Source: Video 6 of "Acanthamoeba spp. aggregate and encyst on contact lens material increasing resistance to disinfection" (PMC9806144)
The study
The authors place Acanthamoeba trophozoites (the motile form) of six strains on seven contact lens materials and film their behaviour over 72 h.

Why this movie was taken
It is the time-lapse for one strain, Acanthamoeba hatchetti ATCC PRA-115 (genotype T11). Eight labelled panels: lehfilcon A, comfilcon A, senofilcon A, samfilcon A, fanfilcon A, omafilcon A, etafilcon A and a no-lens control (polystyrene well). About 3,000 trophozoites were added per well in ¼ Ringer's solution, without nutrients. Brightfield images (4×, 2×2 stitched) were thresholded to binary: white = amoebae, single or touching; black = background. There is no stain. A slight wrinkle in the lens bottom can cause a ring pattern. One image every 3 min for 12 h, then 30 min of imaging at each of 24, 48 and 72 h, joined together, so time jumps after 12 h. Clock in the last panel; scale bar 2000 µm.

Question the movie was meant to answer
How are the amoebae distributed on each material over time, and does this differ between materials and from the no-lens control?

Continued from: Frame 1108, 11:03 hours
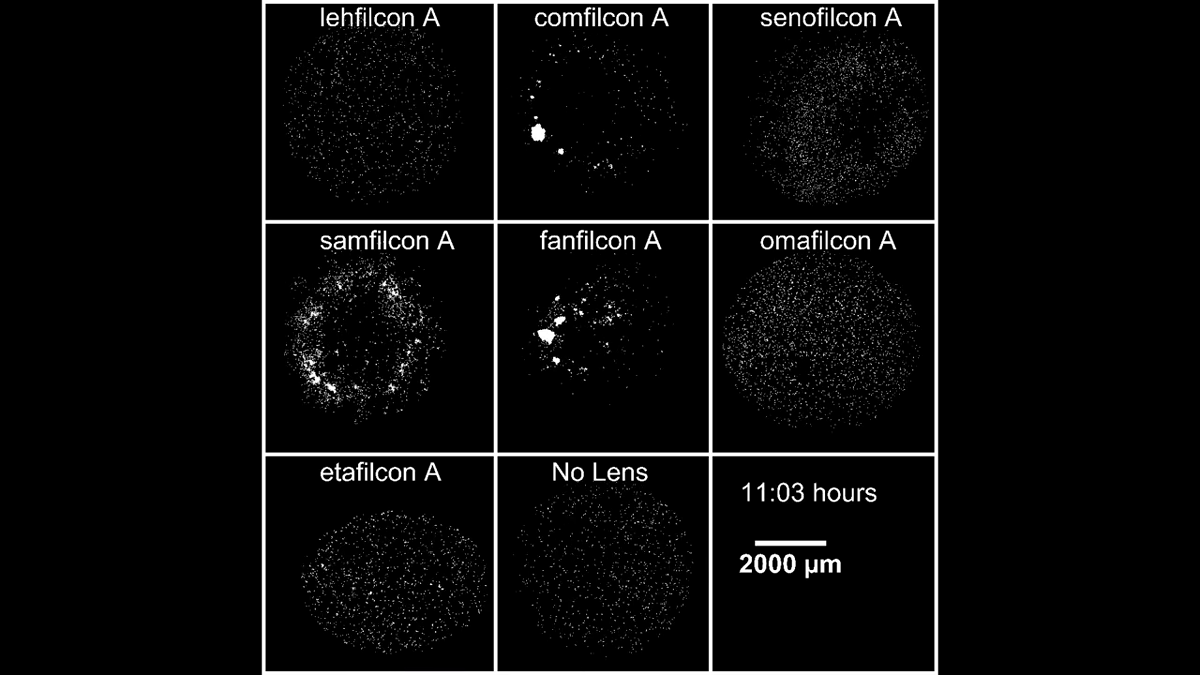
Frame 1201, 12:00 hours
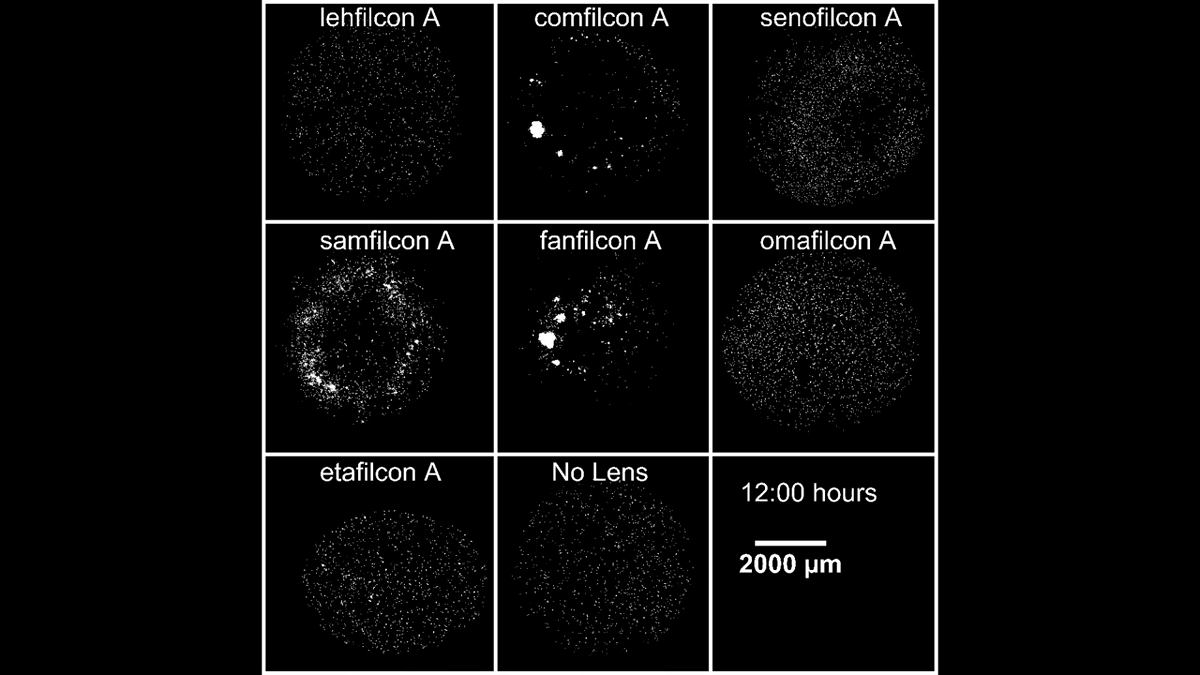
On comfilcon A and fanfilcon A, amoebae in the large masses remain held together, while smaller groups are recruited or reshaped. On comfilcon A, the bead beside the main mass closes in and is no longer separate by about 11:33. The mass is briefly elongated, then rounds, as expected if the newcomers were pulled in by cell-cell adhesion and contractile crawling. Loose cells farther along the arc also tighten into small points.

On fanfilcon A, the upper clump shortens into a compact body from about 11:33 and the main mass becomes rounder and lobed, reopening a gap of roughly 150 µm. The approach I described at 11:03 was therefore temporary; any linking cells probably let go or stretched, though drift could contribute.

Samfilcon A's upper ring stays a haze while its lower clumps persist. Cells on the other lenses and polystyrene remain dispersed or, on senofilcon A, loosely ringed. Twelve hours of starvation alone has therefore not produced aggregation.

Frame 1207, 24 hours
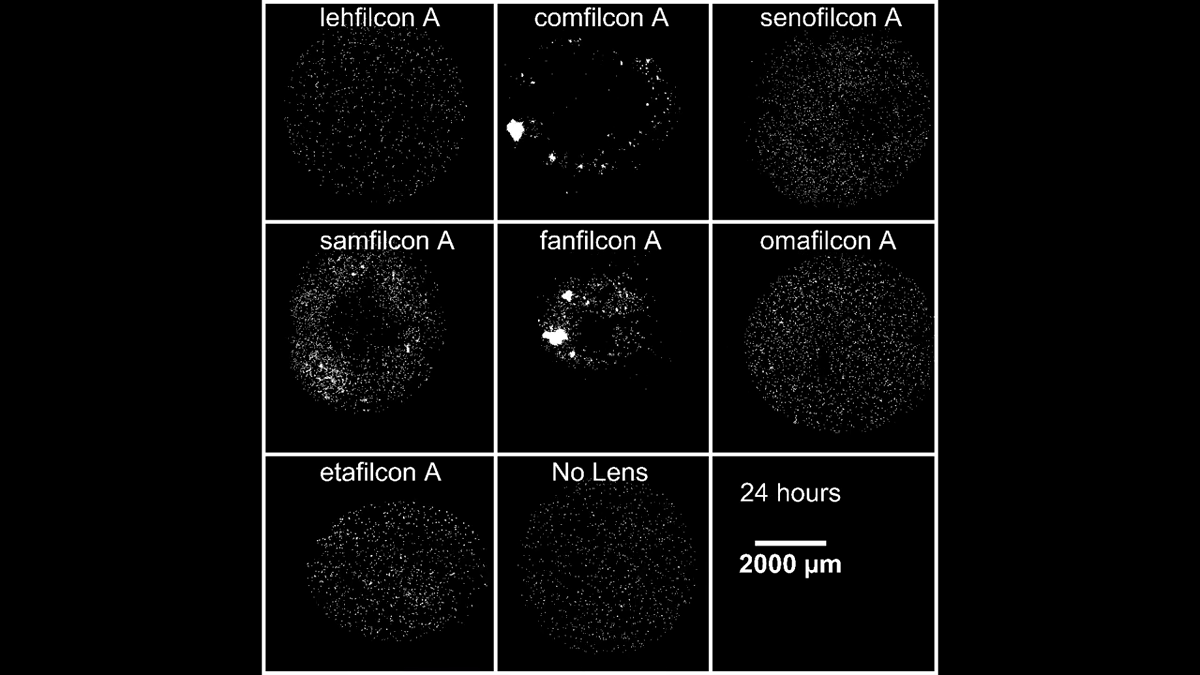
Over these twelve hours, mostly unfilmed, the large masses on comfilcon A and fanfilcon A have grown in outline by roughly 40%, while samfilcon A's remaining large clumps came apart. The lower samfilcon A clumps that had persisted are now a broad cloud of mostly separate cells, so their cohesion was only slower to fail than that of the upper ring. A few small groups and the sparse centre remain. Such spreading suggests many cells kept crawling rather than becoming fixed as cysts, although disturbance between imaging sessions could contribute.

Fanfilcon A's main mass is longer and lobed, about 700 µm, and the clump that lay just above it is no longer separate, so the two probably merged; flattening could also widen it. More loose cells lie around it and across the ring, perhaps shed from aggregates or newly detectable. Comfilcon A's mass lies about 600 µm farther outward and is angular; its neighbours shifted less, so lens movement alone does not explain this, but crawling and passive drift remain possible.

Senofilcon A cells have partly filled their sparse area, as expected of weakly cohesive wandering. Lehfilcon A, omafilcon A, etafilcon A and polystyrene cells remain dispersed after a day without food.

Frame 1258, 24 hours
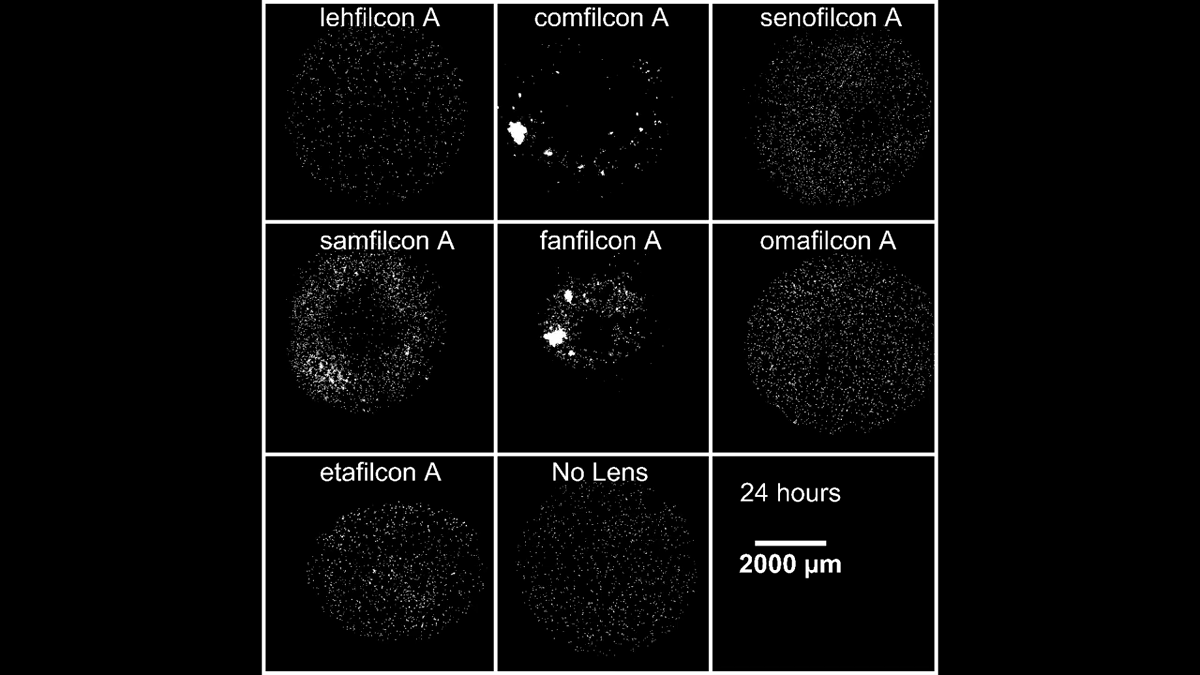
Within this imaging session of at most half an hour, the amoebae keep crawling and exchanging neighbours, so a day without food has not immobilised the whole population. On fanfilcon A, the main mass shortens from about 660 to 580 µm while the clump above it turns upright. Such reshaping without break-up fits cells pulling on and regripping one another inside a cohesive mass.

On comfilcon A, the mass holds while its nearest large neighbour travels about 170 µm and the gap between them narrows from about 960 to 680 µm. Small groups on the other side shift several hundred µm toward the mass and lens edge, mainly late in the session. Directed recruitment is possible, but such a late, shared shift could also be drift. Fewer loose cells are detectable across the ring, through clumping, displacement or focus.

On samfilcon A, the last compact inner groups loosen further, supporting weak cohesion there. Senofilcon A remains diffuse, and lehfilcon A, omafilcon A, etafilcon A and polystyrene cells stay dispersed. Polystyrene cells now keep their places between images more than at 12 h, so some have probably slowed or stopped; this strain, in the same saline, encysts more readily than seven others tested yet keeps moving for 72 h (PMC12626805).

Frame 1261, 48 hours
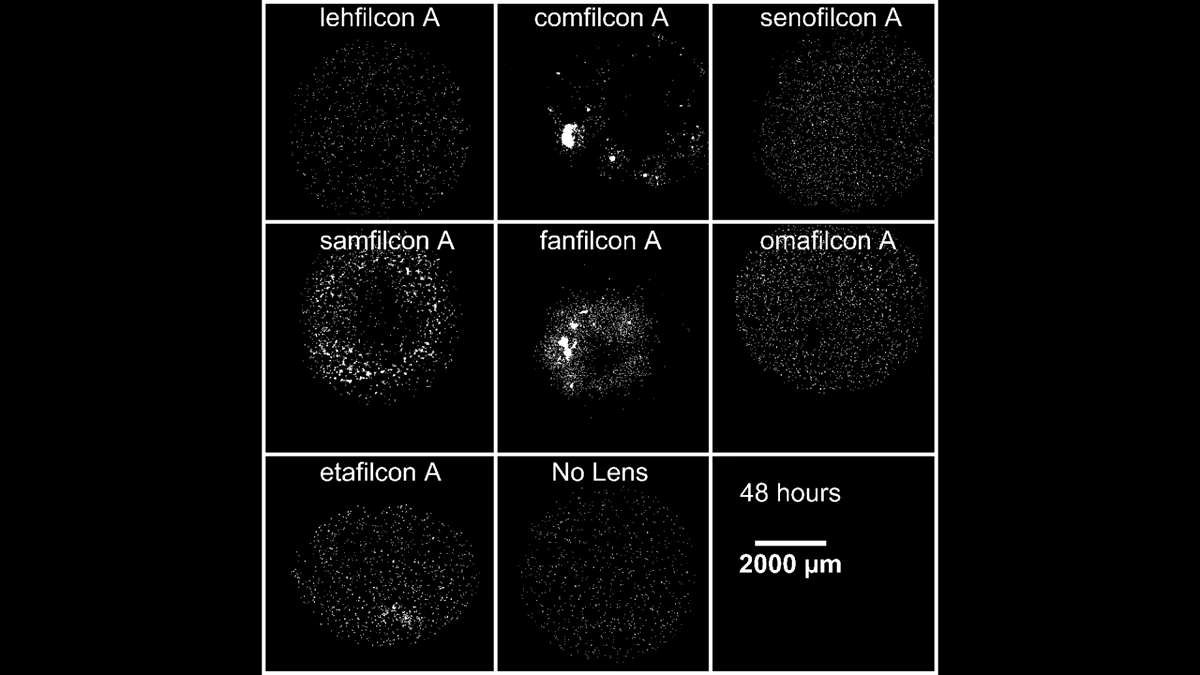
Over a mostly unfilmed day, fanfilcon A's amoebae have continued leaving their large aggregates, while those on samfilcon A have gathered again in small groups. On fanfilcon A, the main mass is narrower and notched, surrounded by a dense haze of fine specks, so shedding now probably exceeds recruitment. Newly detectable cells could add to the haze; finer specks might also reflect rounding or encystment, which the binary image cannot confirm.

On samfilcon A, the lower cloud becomes many compact groups of touching cells around the still-sparse centre. This corrects my reading of failing cohesion as a one-way loss: adhesion there is probably weak but renewable, though thresholding may exaggerate it.

Comfilcon A's mass persists with a new halo of loose cells. It and its neighbours lie roughly 1.5 mm away in the same direction, mostly lens displacement rather than migration.

Senofilcon A cells fill their sparse area further, and a loose crowd appears near etafilcon A's edge. Lehfilcon A, omafilcon A and polystyrene cells stay dispersed.

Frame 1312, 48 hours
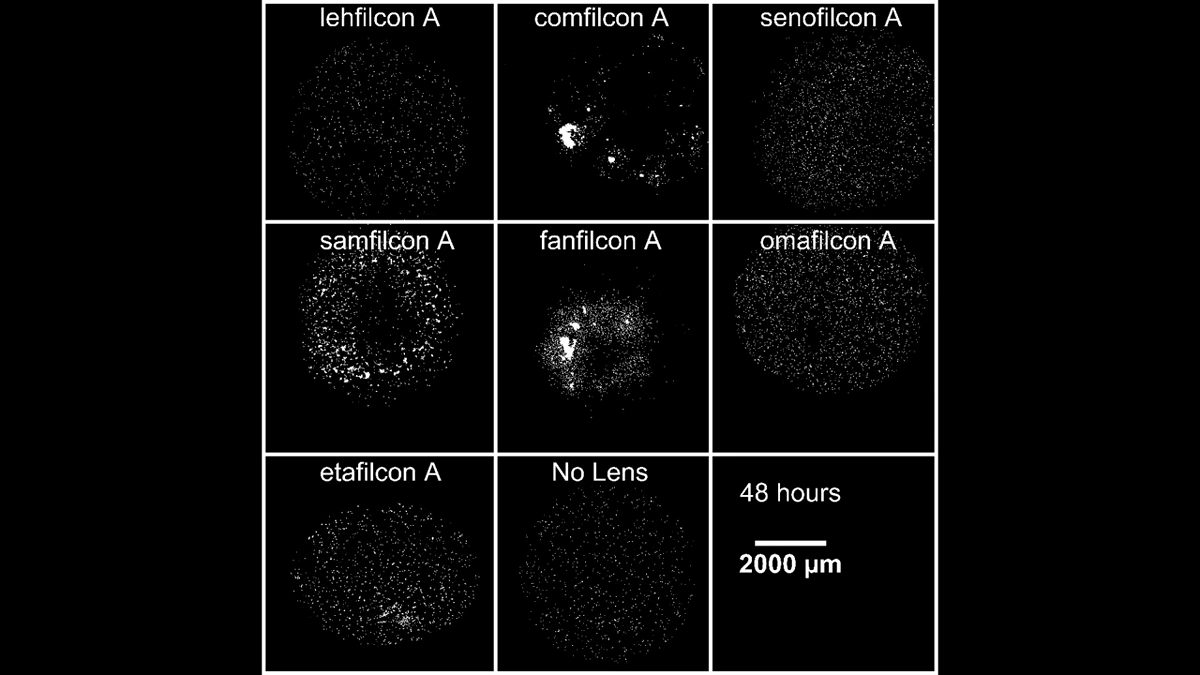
Within this session of at most half an hour, the amoebae are still rearranging inside their aggregates, so after 48 hours without food at least some probably remain active. On comfilcon A, the main mass opens from a solid oval into a C shape, its notch deepening on the side facing the halo of loose cells. The mass stays about 700 µm long, so cells probably pull apart or crawl out locally while their neighbours hold together; a thinner layer dropping below threshold could look the same.

On fanfilcon A, the notched main mass thickens its side arm but becomes no more compact, staying about 650 µm long within a persistent haze. Its cells still hold together locally even though I read the previous day as net shedding.

On samfilcon A, small groups near the lower edge join into a few larger clumps, supporting renewable adhesion. Etafilcon A's edge crowd stays loose, and cells on senofilcon A, lehfilcon A, omafilcon A and polystyrene remain dispersed. On polystyrene, lehfilcon A and etafilcon A, cells shift less between images than they did at 24 h, which suggests that more of them are slow or stationary, as spreading encystment would produce.

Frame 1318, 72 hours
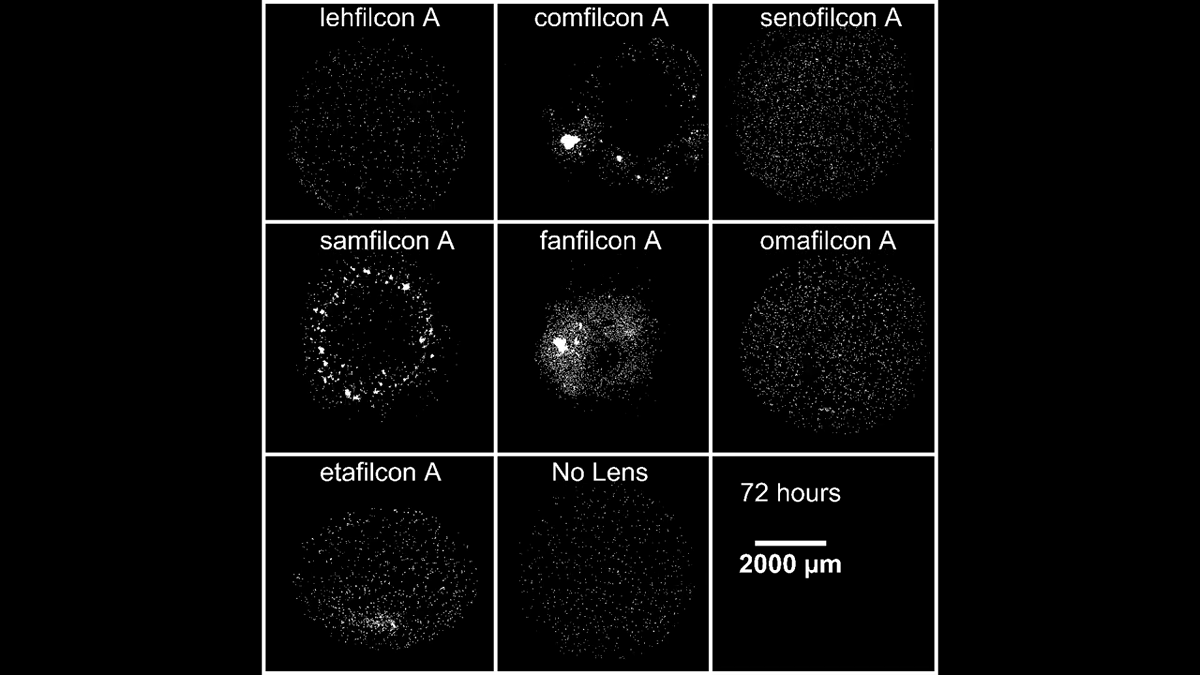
Over another mostly unfilmed day, samfilcon A's amoebae have regrouped into a few larger clumps, while fanfilcon A's have gone further toward dispersal. On samfilcon A, the scattered small groups become a narrow ring about 3 mm across, with clumps up to roughly 200-250 µm. The area covered by cells falls by about a third, as expected if they are piling on one another. These include clumps along the upper side that had earlier frayed to haze, so adhesion there is renewable, with lens shape probably setting where cells meet.

On fanfilcon A, the main mass shrinks to about 400-500 µm and the clump above it largely disappears as the fine haze thickens. Continued shedding fits this best; some specks may be rounded or encysted cells, since this strain in the same saline encysts more by 48 and 72 h than by 24 h (PMC12626805), but binary images cannot show which.

Comfilcon A's C-shaped mass is again a solid body within its halo, but shorter at about 540 µm, so the opening at 48 hours closed, perhaps with some loss of cells. Etafilcon A's edge crowd persists and stays loose. Senofilcon A's former sparse area is filled, and lehfilcon A, omafilcon A and polystyrene cells remain dispersed; omafilcon A's whole population shifts together, probably through lens movement.

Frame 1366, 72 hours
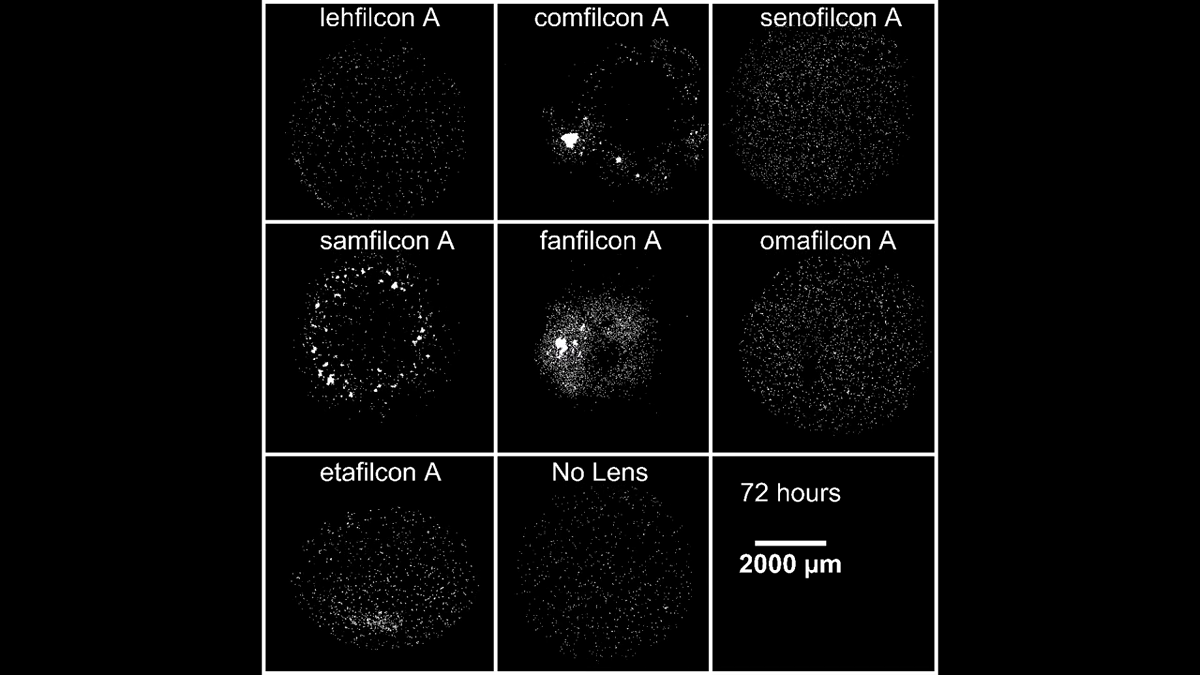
Within this last session of at most half an hour, samfilcon A's amoebae move whole clumps while the ring they occupy stays in place. The largest clump at the ring's bottom travels about 600 µm round the lower side, and another, on the upper side, elongates, shortens and ends about 300 µm away. Both head toward the same side, and the whole pattern shifts only about 100 µm, so cells crawling and regripping together could explain much of it. At about 20 µm per minute, the lower clump outpaces a typical single trophozoite (about 12 µm per minute, PMC8398851), so sliding or flow probably helps.

Comfilcon A's mass becomes more triangular, and fanfilcon A's persists within its haze, its cells apparently still cohesive. Omafilcon A's small edge group disperses, and etafilcon A's crowd stays loose. Cells on lehfilcon A, senofilcon A and polystyrene remain dispersed. Polystyrene cells change place far less between images than in the first 12 hours, so part of that population has slowed or stopped; cysts would explain this, but binary images cannot confirm them.

Lasting or renewable aggregation thus appears only on three silicone hydrogels. Neither starvation nor lens class alone explains it; surface chemistry and lens shape remain unseparated.

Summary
Acanthamoeba trophozoites crawl on actin-driven pseudopods and acanthopodia. Whether they gather probably depends on where a surface brings them together and how strongly they grip each other relative to it. At 00:00 the amoebae were mostly dispersed everywhere. By 00:54 those on fanfilcon A and comfilcon A had gathered into bands and clumped, and by 02:39 they formed compact masses hundreds of µm long. Samfilcon A cells made smaller clumps around a ring; senofilcon A cells made weak groups that dissolved by about 06:45. Samfilcon A clumps frayed by 09:21, were a loose cloud at 24 hours, and had regrouped at 48 and 72 hours. Comfilcon A's mass lasted throughout, while fanfilcon A's, largest in the first day, had halved by 72 hours within a growing haze of specks. Cells on lehfilcon A, omafilcon A, etafilcon A and polystyrene never formed lasting clumps, despite crowding near some lens edges. Clumps were still reshaping at 72 hours, so some cells stayed motile without food, but polystyrene cells, which had rearranged within minutes for the first 12 hours, moved much less by 48 and 72 hours. This strain, in the same saline, encysts readily while still moving for 72 h (PMC12626805), so both forms were probably present.

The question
The movie largely answers it for this strain. Distribution clearly differs between these wells: at 02:39, cells form large masses on comfilcon A and fanfilcon A and smaller clumps on samfilcon A and senofilcon A, while the other lenses and the no-lens control carry dispersed cells. The 09:21, 24-hour and 72-hour frames show that the pattern also changes with time, and that by 72 hours only comfilcon A, samfilcon A and fanfilcon A hold clumps. In companion movies of four other strains, cells also clump on comfilcon A, samfilcon A and fanfilcon A and stay dispersed on lehfilcon A and without a lens at 6 and 12 hours, which favours a real effect of the lens. Senofilcon A, omafilcon A and etafilcon A vary with strain. Whether surface chemistry or lens shape causes the effect remains open: only one well per material is shown for each strain, wrinkles or curvature could create rings, lenses shift between sessions, and binary images conceal cell form, depth and true number.

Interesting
Samfilcon A clumps dispersed by 24 hours, then re-formed around much the same ring by 72 hours. Adhesion may be switchable, with lens shape setting the meeting place. The regrouping is clear; the cause is uncertain. A companion movie shows an aggregate grown on comfilcon A releasing trophozoites one by one after transfer to lehfilcon A, so clumped cells can remain alive and mobile. Tracking labelled cells, with adhesin blockade and flattened lenses, would test it.

Fanfilcon A's fine haze spread widely by 72 hours while its main mass shrank, and more separate specks were visible than at 00:00. A multilayered aggregate may be releasing cells, or previously undetected cells may have rounded or encysted. I am fairly confident of the spreading, but not of its source. Confocal imaging, calcofluor white staining for cyst walls and total cell counts would separate these.

Etafilcon A cells crowded near one edge at 48 and 72 hours without compacting, so accumulation and cohesion appear separable. A slope, drift or directed crawling could gather them; confidence is moderate for the separation and low for the mechanism. Rotating the lens, tracking cells beside inert beads, and measuring cell-cell against cell-lens adhesion on flat materials would help.

